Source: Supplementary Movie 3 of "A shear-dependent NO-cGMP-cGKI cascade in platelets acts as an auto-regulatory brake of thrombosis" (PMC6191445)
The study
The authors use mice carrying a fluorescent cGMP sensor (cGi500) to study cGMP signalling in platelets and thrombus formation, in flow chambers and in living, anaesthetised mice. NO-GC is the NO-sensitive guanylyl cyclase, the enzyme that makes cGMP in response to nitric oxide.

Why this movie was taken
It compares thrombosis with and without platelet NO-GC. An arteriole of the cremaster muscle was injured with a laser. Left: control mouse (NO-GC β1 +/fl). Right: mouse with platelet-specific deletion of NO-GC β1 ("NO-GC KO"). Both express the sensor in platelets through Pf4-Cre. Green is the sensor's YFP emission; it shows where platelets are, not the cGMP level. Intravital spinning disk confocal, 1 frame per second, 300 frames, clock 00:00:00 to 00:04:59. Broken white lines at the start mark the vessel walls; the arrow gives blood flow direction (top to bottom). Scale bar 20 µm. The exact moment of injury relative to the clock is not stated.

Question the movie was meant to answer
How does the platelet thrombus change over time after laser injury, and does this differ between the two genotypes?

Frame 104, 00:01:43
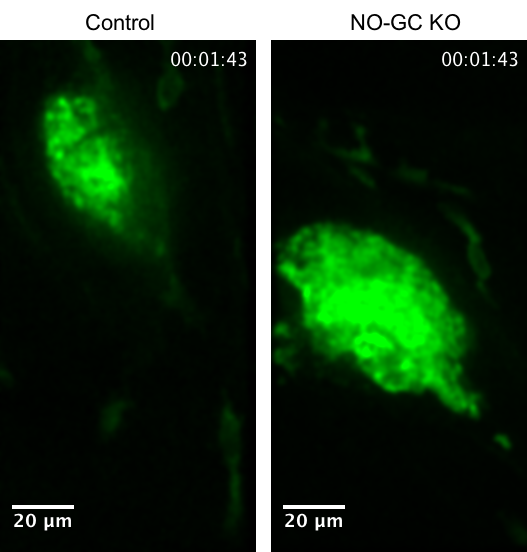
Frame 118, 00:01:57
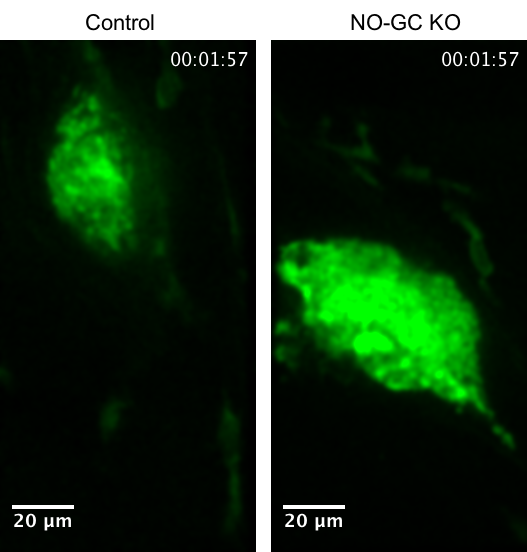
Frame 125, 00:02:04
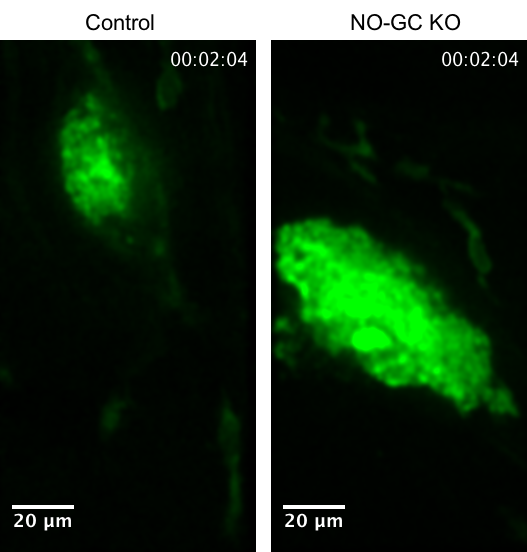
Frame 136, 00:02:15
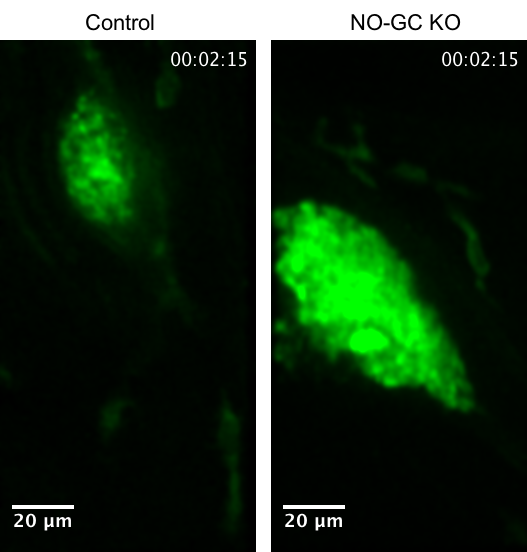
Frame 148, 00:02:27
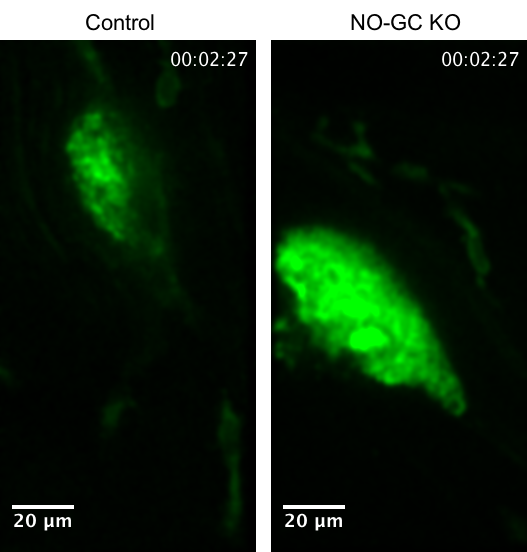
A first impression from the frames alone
A compact, very bright oval body appears within seconds, keeps a dark rim and fades more than a minute later. Seen: a looped, partly hollow patch becomes a uniform saturated oval of about 12 by 8 µm between 1:42 and 1:51. A dark rim separates it from the core. It stays nearly in place while the shell slides, shrinks in apparent size from about 3:07 and merges into the texture by about 3:33. The notes say only that a loop filled. Inference: it could be a tightly contracted platelet island, platelets packed into a wall pocket, or a sensor-bearing leukocyte or macrophage held in the clot. Its sharp rim and uniform signal differ from the granular thrombus around it. Display saturation may hide internal structure.

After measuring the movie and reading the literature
A gap inside a clot fills in
In one mouse a dim gap between a growing clot and the first wall-bound platelets filled in over about 45 seconds, leaving a bright oval region whose signal matched that of the clot's own densely packed core, so no special cell or body is needed to explain it.

A clot on an injured arteriole is not solid from the start. In the knockout clot, the first platelets settle as looped patches on the wall and a larger mass grows over them. At 56-60 s a crescent of dim space lies between the two, probably plasma. The first reader saw a compact bright oval here later and asked whether it was a contracted island, a packed pocket or another cell.

The oval is real, but in 1 of the 3 clots examined. At frames 130-136 it measures 12.1 by 7.2 um, with a smooth outline and a dark seam. It is also visible in the ratio movie of the same clot, so clipping alone did not make it.

Its description changes on measurement. It does not arise in seconds: an arch on the underside of the mass brightens over about 40 s and the gap floor rises from 51 to 248 between frames 64 and 108. Only the last hollow closes in 5-8 s, with flicker that suggests tissue moving through the focal plane. The dark rim is an older seam. The body is not brighter than the core as it forms; it edges ahead only after about frame 118, as the core fades. Nor does it stay put: it moves with the seam away from the wall.

What fills the gap? At equal brightness the oval has nearly the same sensor ratio as other platelets in the clot, with a few bins that differ. The pocket more than doubles in brightness while neighbouring wall regions barely change. The simplest reading is ordinary platelets packed into a wall pocket. Identity, density and sealing are untested: there are no other labels, z-stacks or unsaturated data.

I first thought the core pressed the pocket shut, because one column gave a correlation of -0.91. Using all frames and four columns it ran from -0.90 to +0.65, and little was left after detrending. The cause of filling is therefore open: pressing, recruitment, contraction or motion in depth.

A leukocyte remains possible, since Pf4-Cre marks some, but no cell is seen arriving and both pieces are visible beforehand. Leaked sensor should be dimmer than packed platelets.

The paper prints the gap and the oval in Fig. 4a without comment; its movie description does not mention them. Compacted cores and trapped plasma in this same injury model are known (PMC10771506), so what remains is one well-resolved example. It says nothing about the genotype.

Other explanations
(a) Saturation plus focus or z-drift as the whole explanation: about 15%; certainly contributes. For: clipping, flicker at f99-106, a similar core remnant. Against: the oval is also seen in the ratio movie, the gap narrows steadily, the static wall cell moves under 0.2 um in plane up to f114. Axial drift was not measurable.
(b) Sensor-bearing leukocyte or macrophage: about 8%. For: size, smooth outline; Pf4-Cre labels about 13% of leukocytes in a reporter mouse. Against: built in place from two pieces visible 15-50 s earlier, no arrival seen, matched ratio. Not excluded; matched ratio is weak evidence because a knockout leukocyte could look the same.
(c) Lysed or ballooned platelets releasing sensor into a sealed pocket: about 5%. For: uniform, lasting fill. Against: dilution should make it dimmer than packed platelets; no separate washout.
(d) Laser-site autofluorescence: about 2%. Appears about 90 s after the first platelets, with a normal sensor ratio.

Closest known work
Nearest opened: PMC10771506 (passages): mouse cremaster laser injury, with clot contraction and deformation, a compacted core and plasma trapped in interstitial spaces. Same: model and kind of process. Left as new: only the second-by-second filling of one identifiable pocket. PMC12244541 (passages): densely and sparsely packed platelet regions by electron microscopy in mouse jugular haemostatic masses; fixed tissue, no timing. PMC9192180 (passages): local aggregate contraction exceeds global contraction in microfluidic clots after flow stop. PMC8037568 (passages): Pf4-Cre marks about 13% of leukocytes; bears on rival b. Abstracts only, not opened: PMC3531453 (Pf4-Cre in other lineages), PMC5459805 (synchronised ballooning).

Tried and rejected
Pressing by the core as cause: the single-column correlation did not survive more columns, all frames or detrending. The claim that the body stayed put during recoil: it moved with the seam while the wall layer beneath widened from about 4.2 to 6.5 um. Fixed-threshold segmentation gave no body at several frames between 102 and 124, where it touches the saturated core or is too large for the centroid test. Static-cell registration jumped from f115 and was not used there. Red and blue channels are empty. Extrapolated YFP was used only for ranking, since the colour map was decoded with an assumed Fire table. A compact-island scan also found core remnants; the control gave 6 weaker hits without a sharp seam. Six searches on packing, contraction, trapped leukocytes and hierarchy gave no closer match (31-33 include off-topic returns).

